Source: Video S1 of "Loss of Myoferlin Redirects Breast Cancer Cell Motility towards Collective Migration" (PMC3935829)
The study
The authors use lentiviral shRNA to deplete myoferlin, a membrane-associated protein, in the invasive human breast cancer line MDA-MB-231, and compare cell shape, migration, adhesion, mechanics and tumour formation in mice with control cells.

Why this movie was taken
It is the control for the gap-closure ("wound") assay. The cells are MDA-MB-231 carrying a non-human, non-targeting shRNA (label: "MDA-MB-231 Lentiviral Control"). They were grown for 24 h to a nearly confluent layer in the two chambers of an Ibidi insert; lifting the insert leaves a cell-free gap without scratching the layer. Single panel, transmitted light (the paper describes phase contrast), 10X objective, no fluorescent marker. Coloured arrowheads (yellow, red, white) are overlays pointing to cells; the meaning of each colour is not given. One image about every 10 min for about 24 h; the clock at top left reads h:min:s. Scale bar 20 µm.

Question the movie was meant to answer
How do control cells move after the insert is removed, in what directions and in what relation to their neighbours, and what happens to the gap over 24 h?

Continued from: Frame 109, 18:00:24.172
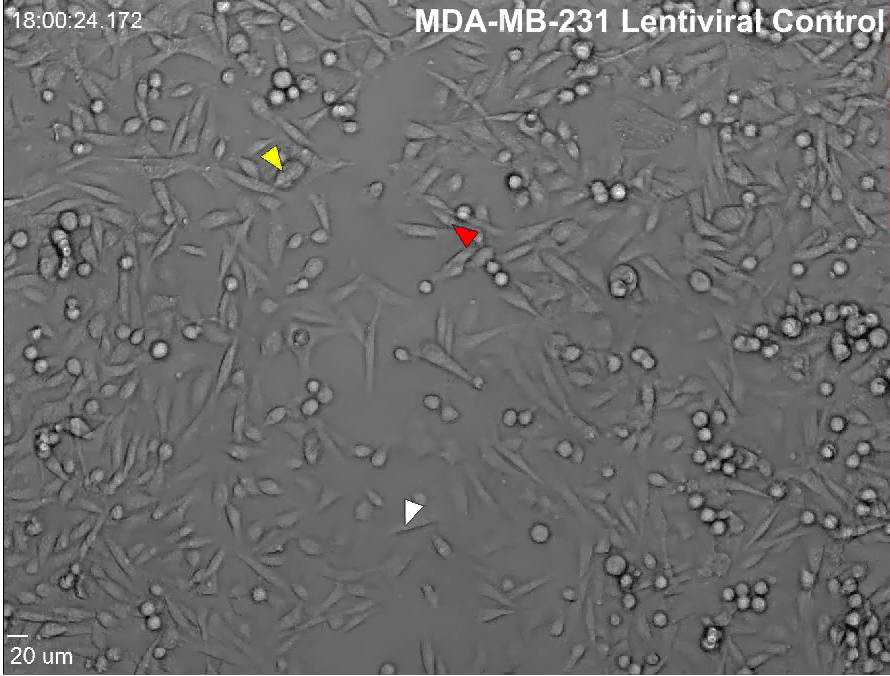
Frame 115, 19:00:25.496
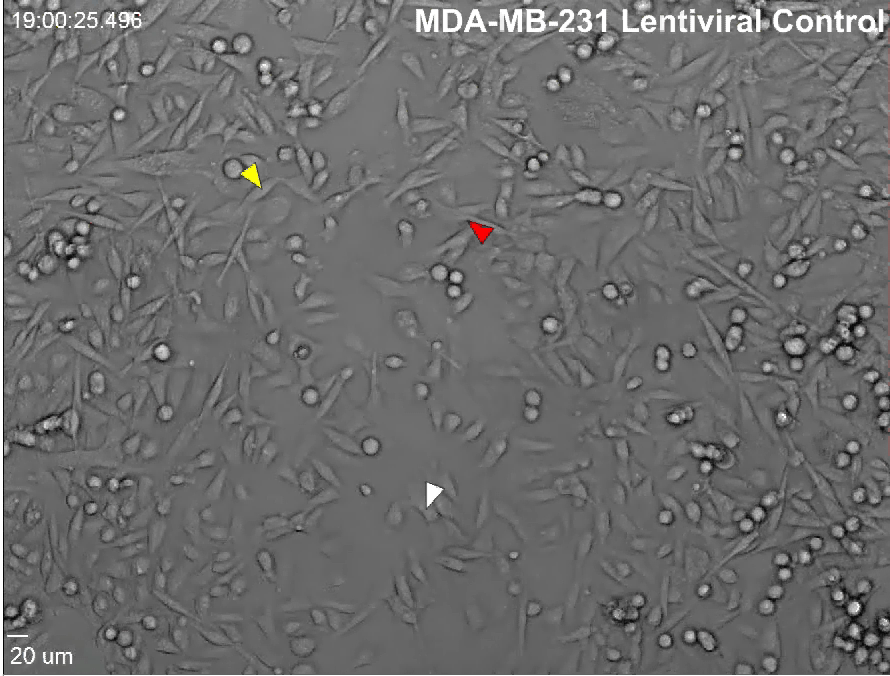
The control cells keep filling the gap, yet all three marked cells end this hour further back, so closure does not depend on each cell advancing steadily. The yellow-marked cell withdraws about 25–30 µm in several small steps, fastest between 18:30 and 18:40. The red-marked cell holds until about 18:30, then slips back roughly 15 µm, and the white-marked cell drifts about 25 µm obliquely toward its own side.

At mid-gap, the wedge-shaped cell pulls its body away from a thinning tail. By 18:40 it is a compact, granular body, perhaps contracting under myosin or unhealthy. The long spindle nearby shortens to about half its length after 18:40, probably as its end adhesions release. Meanwhile, spindles from both sides form a new loose file across the upper gap by 19:00.

A doublet right of mid-gap looks like one large round cell from 18:20 to 18:40, then two again, so I cannot separate overlap from division here.

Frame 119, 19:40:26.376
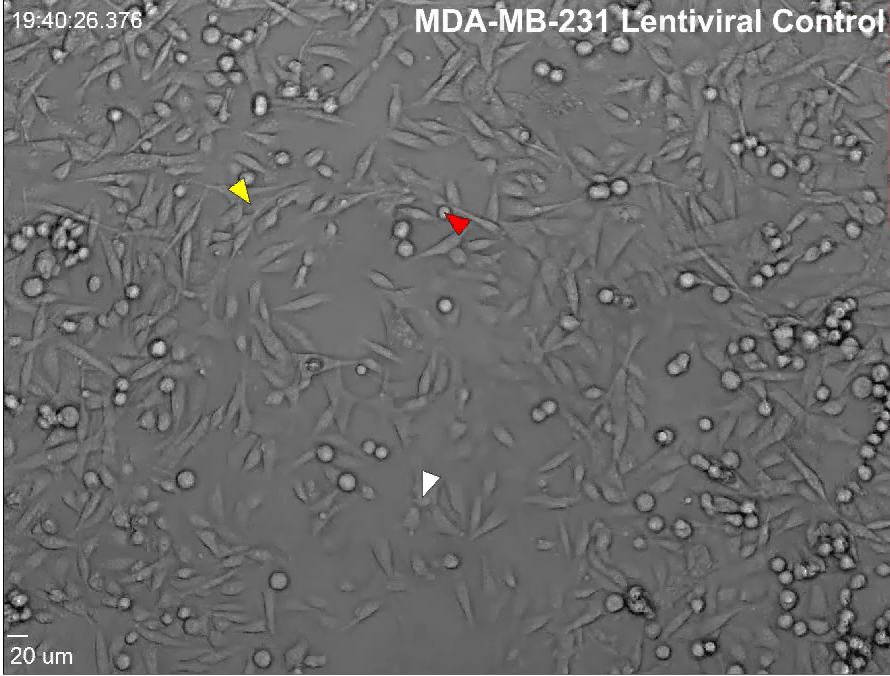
The control cells consolidate their crossing of the upper gap while dividing inside it. The loose file seen at 19:00 persists, and its spindles lengthen and overlap until they nearly reach the red-marked cell. That cell moves about 25 µm outward, mostly between 19:20 and 19:30, so free space still draws it forward after its retreat. The yellow-marked cell slips about 20 µm backward and along the border, and the white-marked cell only wavers.

Proliferation is clear here. A large round cell above the white-marked cell becomes an equal pair by 19:10 and stays paired, and another below the red-marked cell becomes a doublet by 19:40. Large round cells appear beside the first pair by 19:30, probably entering mitosis. These daughters have not yet re-spread, so they add cells but little coverage.

The compact granular body at mid-gap flattens and lengthens again by 19:20. It is therefore still adhering actively, which makes contraction likelier than ill health as the reason for its earlier shape. A pocket roughly 70–100 µm wide remains beneath the file.

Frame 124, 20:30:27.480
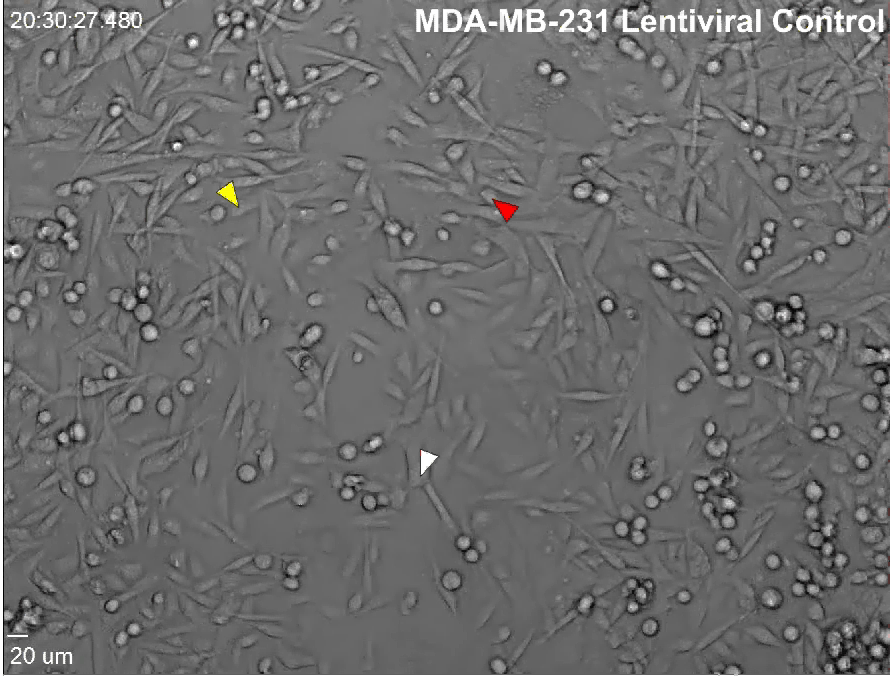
The control cells bridge the middle of the gap and lose the link again, which supports strong pulling through weak contacts. From 20:00 a process stretches between the granular cell with a large inclusion on the left and an elongated granular cell on the right, reaching roughly 90 µm by 20:10 and persisting at 20:20. By 20:30 it is gone, leaving a compact bright body on the left and a shortened cell on the right. An adhesion or contact probably failed under myosin tension, letting both ends recoil.

The red-marked cell gives up its last advance, moving about 50 µm back toward its sheet, mostly after 19:50. The white-marked cell creeps about 20 µm along the gap, while the yellow-marked cell wavers.

Proliferation continues. Beside the white-marked cell, a large round cell shows a cleft at 19:50 and becomes an irregular cluster, perhaps through abnormal division or overlap; below, another becomes a doublet by 20:30. The upper file shifts upward, and open substrate still interrupts mid-gap.

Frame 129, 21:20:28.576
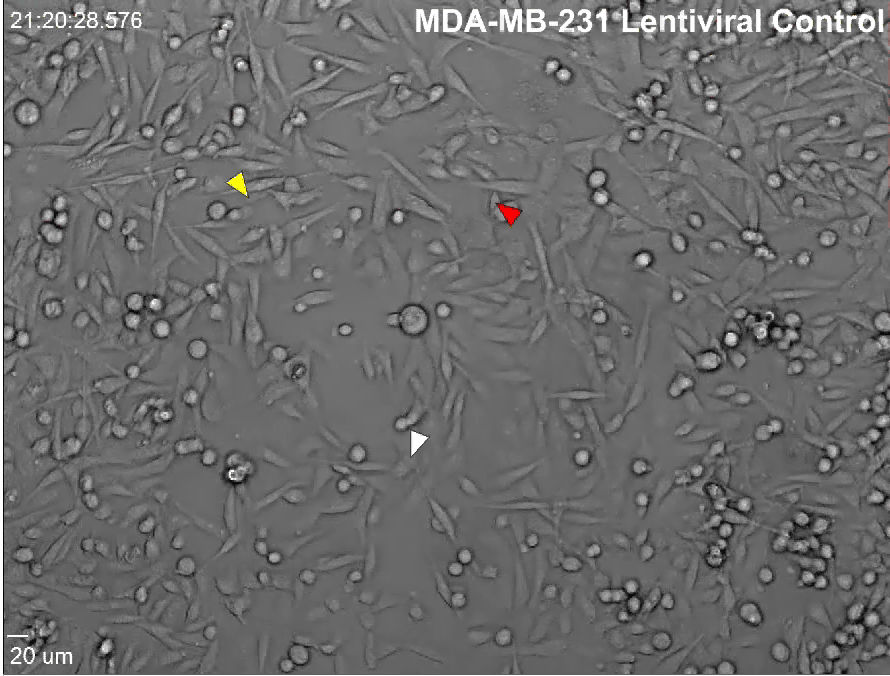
The large granular cell at mid-gap, which contracted at 18:40 and re-spread by 19:20, now stops crawling and lets go of the substrate, probably to divide. It is a broad spindle at 20:30, tapers with its body gathered at one end by 20:50, is a teardrop at 21:00 and a sphere roughly 30 µm across by 21:10, larger than most round cells here, so it may be polyploid. In mitosis, focal adhesions are dismantled (PMC9106588) while cortical tension and osmotic swelling round the cell (PMC7423972). The small body beside it at 21:20 could be a bleb or a neighbour, and no division is visible yet. It was probably the right-hand partner in the broken link, so early rounding, not only failure under tension, may explain that loss.

To its lower left, three separate round cells at 21:00 become a bright, lobed clump by 21:10, probably by sticking together, though one may be dividing irregularly within it.

The white-marked cell moves about 20 µm along the gap, mostly before 21:00, and the yellow-marked cell gains about 15 µm. The red-marked cell backs up, then largely recovers. The upper crossing persists, but a mid-gap pocket roughly 80–90 µm wide remains.

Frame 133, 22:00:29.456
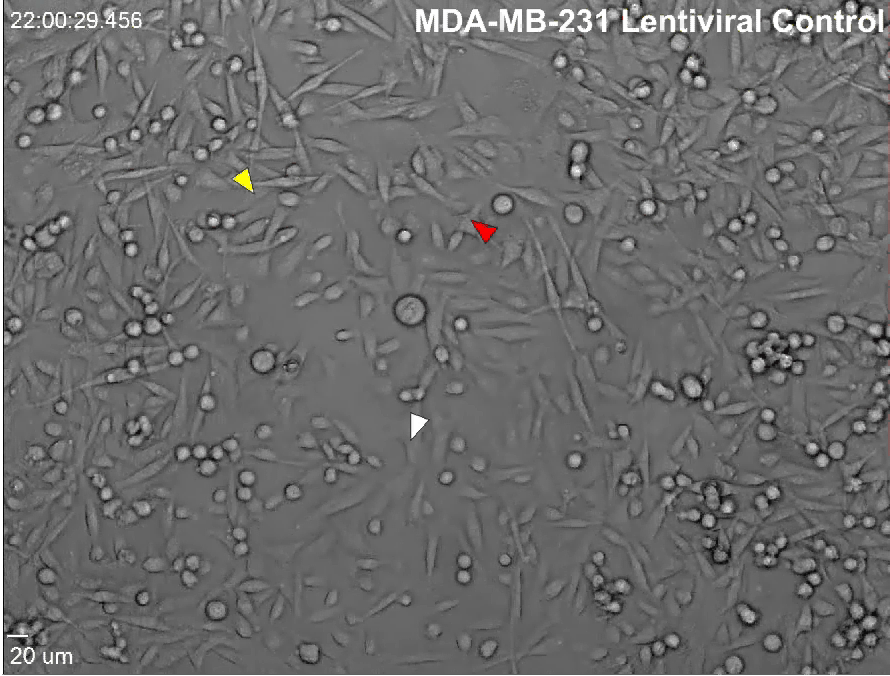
The control cells gain little cover in the gap now, partly because several inside it give up spreading, probably to divide. The large mid-gap sphere stays round and undivided about 50 min after rounding, compatible with mitosis, perhaps prolonged if it is polyploid. Beside the red-marked cell, a neighbour goes from oval at 21:40 to round by 21:50; next to it a spread cell narrows to a teardrop at 21:50 and is round at 22:00. Losing adhesions this fast while cortical tension rises fits mitotic entry, though no cleavage is visible yet.

The red-marked cell advances about 25–30 µm, over half in the first 10 min. The white-marked cell creeps roughly 15 µm along the gap, and yellow barely moves. Behind red, spindles lengthen and align nearly end to end, more along the gap than across it. Below the upper crossing, open substrate is now broken into pockets of roughly 60–90 µm.

The lobed clump resolves into separate round cells by 21:50, which supports aggregation.

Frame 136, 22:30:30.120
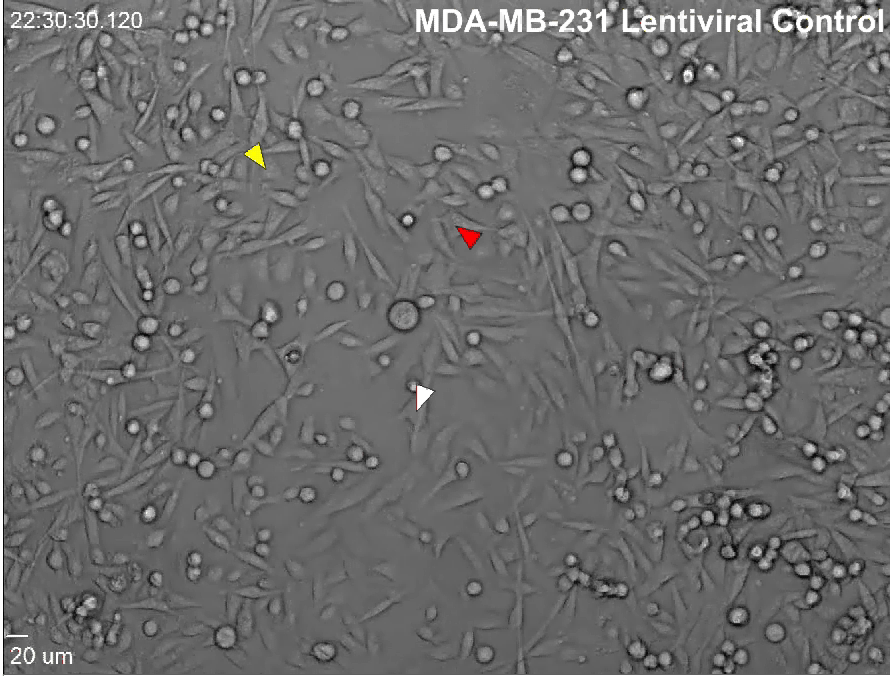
The rounding seen at 22:00 was probably mitosis, because the control cells beside the red-marked one now divide. One round cell is already an equal pair by 22:10. The other is elongating and bright at that time, then a clear pair by 22:20. The daughters remain rounded, so they add cells before they add coverage. At the left of the gap, another large round cell is replaced by two smaller ones by 22:30, probably daughters that shifted slightly as they separated. The giant sphere is still undivided about 80 min after rounding, which strengthens the case for delayed mitosis but does not exclude ill health.

Meanwhile migration continues. The white-marked spindle moves steadily, about 30 µm along the gap, and the red-marked cell gains about 15 µm outward. The yellow-marked cell moves about 25 µm, mostly along its border and fastest after 22:20. The inclusion-bearing cell spreads into a branched shape, with spindles reaching toward it, so it is probably still alive. These cells narrow the mid-gap opening, though a stretch of roughly 80 µm remains clear.

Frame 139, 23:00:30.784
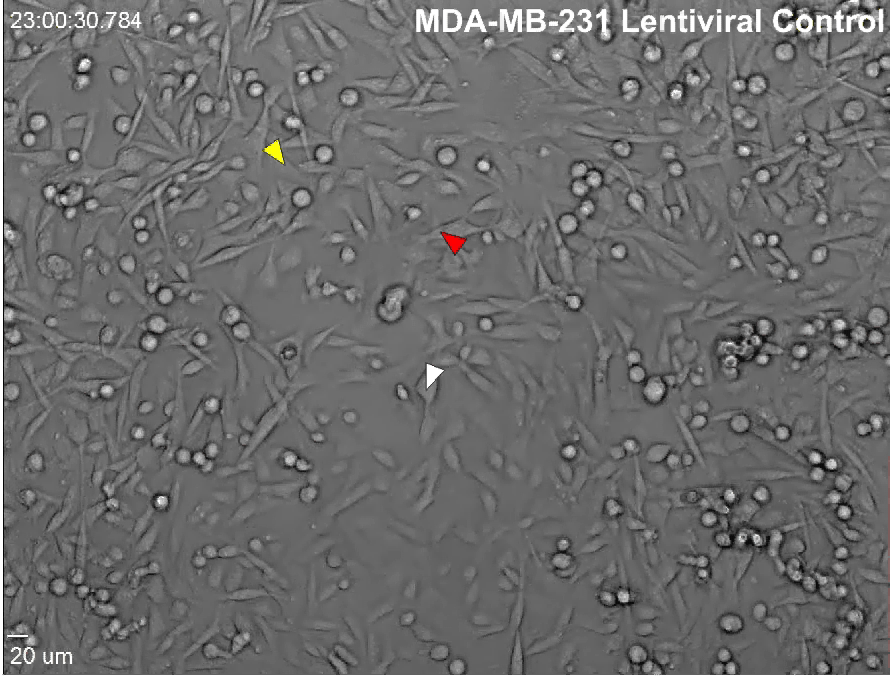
The giant mid-gap cell finally breaks its symmetry, and the control cells keep dividing as they close the gap. This cell stays spherical until 22:50, about 100 min after rounding, then becomes an indented, lobed body by 23:00. The abrupt change fits anaphase and a contracting actomyosin furrow after a long mitosis. The irregular lobes could mean abnormal, perhaps multipolar, division, or apoptotic blebbing, and separate daughters are not yet visible. To its left, a smaller round cell gives way in the same 10 min to small, knobbly bodies beside a neighbour, probably daughters blebbing as they re-spread. Near the yellow-marked cell, an oval cell rounds by 22:50, probably entering mitosis.

Migration continues at modest speed. The yellow-marked cell turns outward and gains roughly 20 µm at a fairly even pace, the red-marked cell gains about 15 µm, and the white-marked cell moves about 25 µm along the gap, slowing after 22:40. Open substrate still persists around mid-gap, so closure remains incomplete.

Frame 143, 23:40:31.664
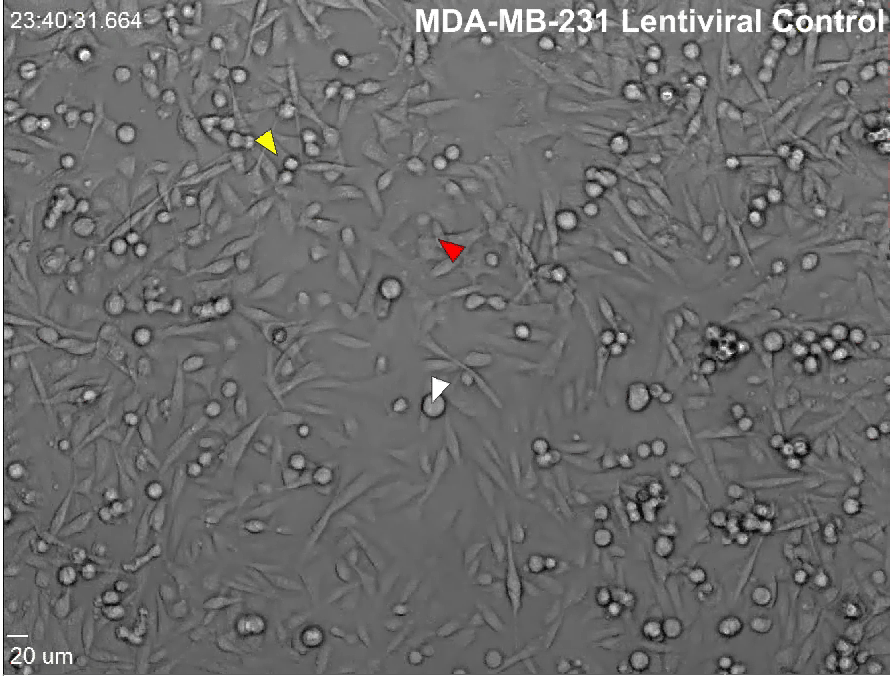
The control cells end this interval dividing more than advancing, and mitosis now stops a tracked migrant. The white-marked spindle thickens to an oval by 23:10 and is round by 23:30, with no cleavage yet. It has probably disassembled its focal adhesions and raised cortical tension for mitosis, giving up front–rear polarity.

The giant cell stretches into a knobbly dumbbell by 23:10 and two unequal bodies by 23:20, favouring late, irregular division over apoptosis. By 23:40 one sphere of about 25 µm remains, with a small appendage. The partner may have flattened or slipped beneath it, or the furrow may have regressed; I cannot tell which.

Next to the yellow-marked cell, two round cells become two pairs by 23:30, confirming the suspected mitotic entry there, and another divides below the red-marked cell by 23:40. The knobbly daughters left of the giant cell flatten, evidently re-adhering.

The yellow-marked cell slips back roughly 10 µm and the red-marked cell barely moves. With open substrate still persisting at mid-gap, nearly 24 h of individual, reversible crawling plus division has largely populated the gap without sealing it.

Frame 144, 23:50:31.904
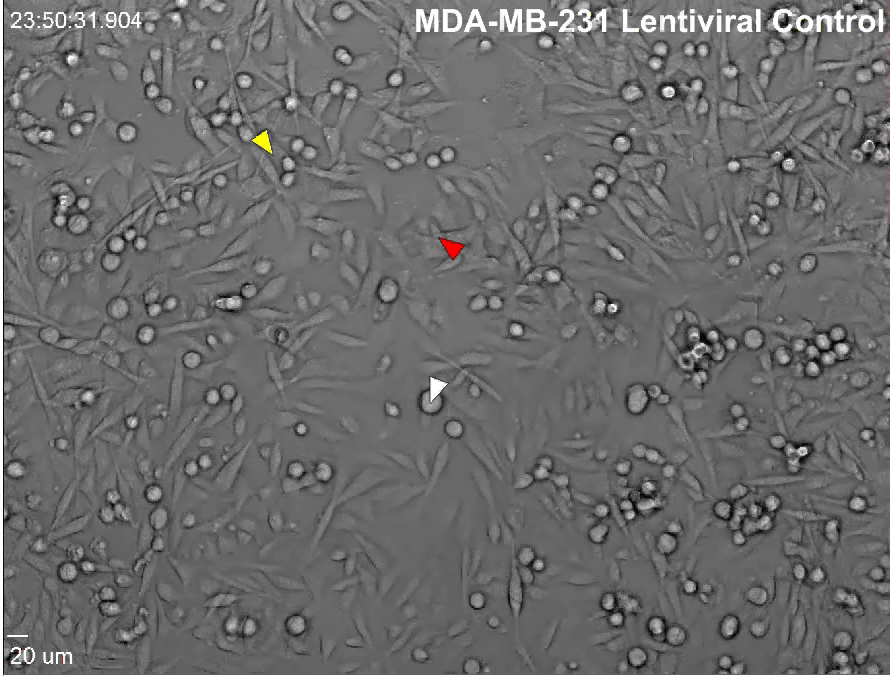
The migrating control cells hardly move in this last 10 minutes. The yellow- and red-marked cells stay within about 5 µm, and the white-marked cell is still round and uncleaved some 20 minutes after rounding, compatible with mitosis before anaphase. Just below it, another round cell appears where spindles lay at 23:40; it may have rounded for division or drifted in. The new pair below the red-marked cell becomes two rounder bodies, probably daughters with tense cortices that have yet to re-spread. The giant cell remains a sphere with its appendage, so its outcome is unresolved.

The largest shifts are in rounded clumps of the right layer. One loosens and moves about 25 µm, and a group of four becomes three about 30 µm away, while nearby spindles stay put. At 2–3 µm/min, these cells are probably weakly attached and carried passively rather than crawling.

No continuous cell-free lane remains. Small patches of open substrate, mostly under about 60 µm, persist at mid-gap and below, so the dispersed, dividing cells have filled the gap to nearly the loose packing of the left layer at the start without sealing it.

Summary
MDA-MB-231 control cells close the gap as individual crawlers. Each probably rebuilds front–rear polarity repeatedly, through actin protrusion, integrin adhesion and myosin-driven rear retraction, with only weak holds on its neighbours. For the first 40 min both borders stay almost still, edge spindles lie parallel to the roughly 430 µm gap, and some rounded cells flatten and attach. By 3:40 cells leave the right border singly, and by 6:40 both sides invade. At 9:40 the gap is about 250 µm wide at mid-height, with cells dispersed and bare substrate opening behind the front. From about 12:40 spindles stretch across and touch, but these bridges repeatedly break (13:10, 16:20, 17:40–18:00, 20:30). Later crossings in the upper gap last longer. Division, seen from about 4:00 and frequent after 19:00, adds cells while interrupting their crawling; the white-marked migrant is round by 23:30. By 23:50 no continuous cell-free lane remains. The gap is populated almost as densely as the loose left layer was at the start, with patches of open substrate, mostly under about 60 µm, at mid-gap and below.

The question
Control cells move mainly as single spindles, outward on balance but with pauses, sideways runs and reversals. The red-marked cell ends about 270 µm from its start. The yellow-marked cell lies roughly 105 µm out at 9:40 but ends only about 50 µm from its start. The white-marked cell backs up, re-advances and falls back (4:40–6:40), advances again by 9:10 and later runs along the gap. Neighbours sometimes form files, but contacts are temporary. The gap becomes populated without full closure (0:00, 9:40, 17:10, 23:50). The movie answers clearly for direction and gap fate, and partly for neighbour relations, because junctions are unlabelled and only three cells were followed. It cannot by itself show myoferlin's role; in the paper's companion movie of depleted cells, the borders advance as broader, more continuous fronts.

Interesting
1. Bridges stretch, then vanish, as at 20:00–20:30, when only shortened cells remain. Weak contacts or adhesions may fail under myosin tension. I am confident that links are lost, but not of the cause, since mitotic rounding could contribute. Test with paxillin and N-cadherin reporters, traction microscopy and mild myosin inhibition.

2. One large granular mid-gap cell can be followed as it crawls, contracts (18:40), re-spreads (19:20) and then rounds by 21:10. It stays spherical for about 100 min and becomes two unequal bodies by 23:20, then apparently one sphere with an appendage by 23:40. This could be prolonged mitosis in a polyploid cell with a failing furrow. Moderate confidence in mitosis, low in polyploidy or furrow failure. Test with H2B and tubulin reporters and daughter tracking.

3. The sparser left layer barely advances by 3:40, while the right one invades; the left half of the gap fills later and matches the right half only near the end. Crowding and contact inhibition of locomotion may favour persistent outward movement. Low confidence: one field, few tracked cells. Test by seeding the two chambers at controlled densities, blocking proliferation and tracking many cells.

